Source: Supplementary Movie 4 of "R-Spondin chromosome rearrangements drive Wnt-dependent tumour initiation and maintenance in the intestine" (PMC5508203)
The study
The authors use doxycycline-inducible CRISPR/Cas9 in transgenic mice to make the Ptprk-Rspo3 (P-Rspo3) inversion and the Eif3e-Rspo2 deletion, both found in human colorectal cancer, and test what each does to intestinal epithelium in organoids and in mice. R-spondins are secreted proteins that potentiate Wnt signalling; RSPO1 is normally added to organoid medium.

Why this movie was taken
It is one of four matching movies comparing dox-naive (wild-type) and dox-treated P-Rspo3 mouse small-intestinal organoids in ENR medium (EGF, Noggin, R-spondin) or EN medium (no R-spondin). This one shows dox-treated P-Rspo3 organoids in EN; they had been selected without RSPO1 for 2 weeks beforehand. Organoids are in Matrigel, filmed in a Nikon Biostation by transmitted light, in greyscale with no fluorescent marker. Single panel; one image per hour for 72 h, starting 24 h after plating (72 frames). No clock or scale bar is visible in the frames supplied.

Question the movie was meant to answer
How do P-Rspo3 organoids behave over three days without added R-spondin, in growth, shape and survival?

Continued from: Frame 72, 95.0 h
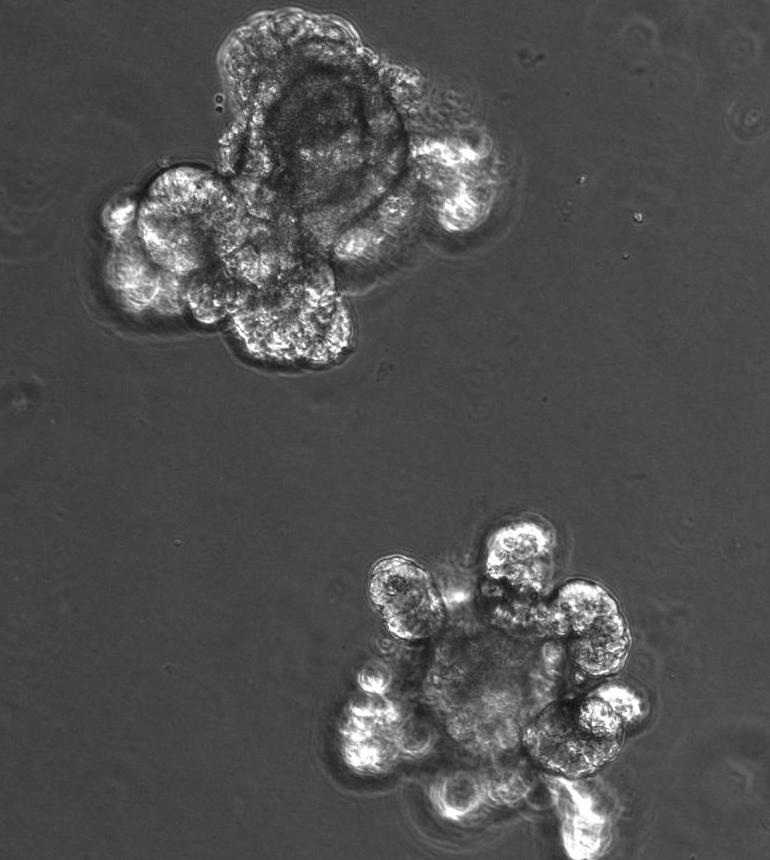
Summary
Each organoid is a closed intestinal epithelium whose crypt-like buds normally hold stem and Paneth cells and feed a central body that sheds cells into the lumen. R-spondin keeps Frizzled on stem cells so they can respond to Wnt; here the cells probably supply their own Rspo3.

Both epithelia were already budded at 24 h. By 47 h, short buds had become rounded crypts and fingers, some with waists, and one lobe of the upper organoid had divided. Growth from 47 to 56 h was mostly in the crypts. In the lower organoid, a long crypt's tip notched by about 60 h and parted into two bulbs after 66 h, a probable branch. The upper body's far end widened again after 65 h, around a lumen that had been darkening since about 60 h, probably filling with shed material. By 80 h, crypts ringed the lower organoid's body, and several lengthened or budded again by 95 h. Division probably supplied the cells, while local constriction shaped the necks. Rounded, probably dying cells gathered at the edges, but neither epithelium collapsed.

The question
P-Rspo3 organoids survive, grow and become more branched over three days without added R-spondin. Between 24 and 95 h, the projected area of each organoid rises about 2.4 to 2.5 times; 47, 65 and 86 h show intermediate steps. Probable cell death stays local.

The matching movies sharpen this. The wild-type organoid in EN starts as a small unbudded sphere, loses cohesion from about 39 h and is a heap of loose rounded cells by about 53 h. The wild-type and P-Rspo3 organoids in ENR stay budded and enlarge about 2.4 times, so these P-Rspo3 organoids grew as much without R-spondin as those given it.

The movie answers clearly for these two organoids' growth, shape and survival, but only partly for the line, since two organoids, and one in each matching movie, cannot give rates or survival frequency. It cannot show that Rspo3 is the cause: that needs Rspo3 to be measured and blocked. Prior selection also means it shows maintained independence, not its acquisition.

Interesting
Crypts stay distinct instead of merging into a thin-walled cyst, the form typical of Apc-mutant organoids. These cells may therefore still need local Wnt and retain differentiation; colorectal cancer lines with RSPO fusions are indeed sensitive to porcupine inhibitors [PMC7697568]. The budded form is clear; the mechanism is a moderately confident guess. Porcupine inhibition, with Lgr5, lysozyme and Ki67 staining, would test it.

Rounded cells appear on the upper body's basal flank from about 44 h and form a row by 56 h. That flank was nearly clean at 33 h, so plating debris alone is unlikely. The dying wild-type organoid in EN also piles rounded cells outside its basal outline, but around its whole surface. Basal extrusion is therefore plausible, though confidence is modest, as no cell was seen leaving. Live membrane and caspase-3 reporters in confocal time-lapse would show their origin.

The two organoids gain area by nearly the same factor yet diverge in form: the upper builds a large body and broad lobes, the lower a modest body with many smaller buds. The difference is visible, but two organoids cannot establish a pattern, and they already differed at 24 h. Rspo3 level, Paneth-cell number or lumen pressure might explain it. Clonal tracking with Rspo3 in situ hybridisation, Paneth counts and lumen puncture could separate these.

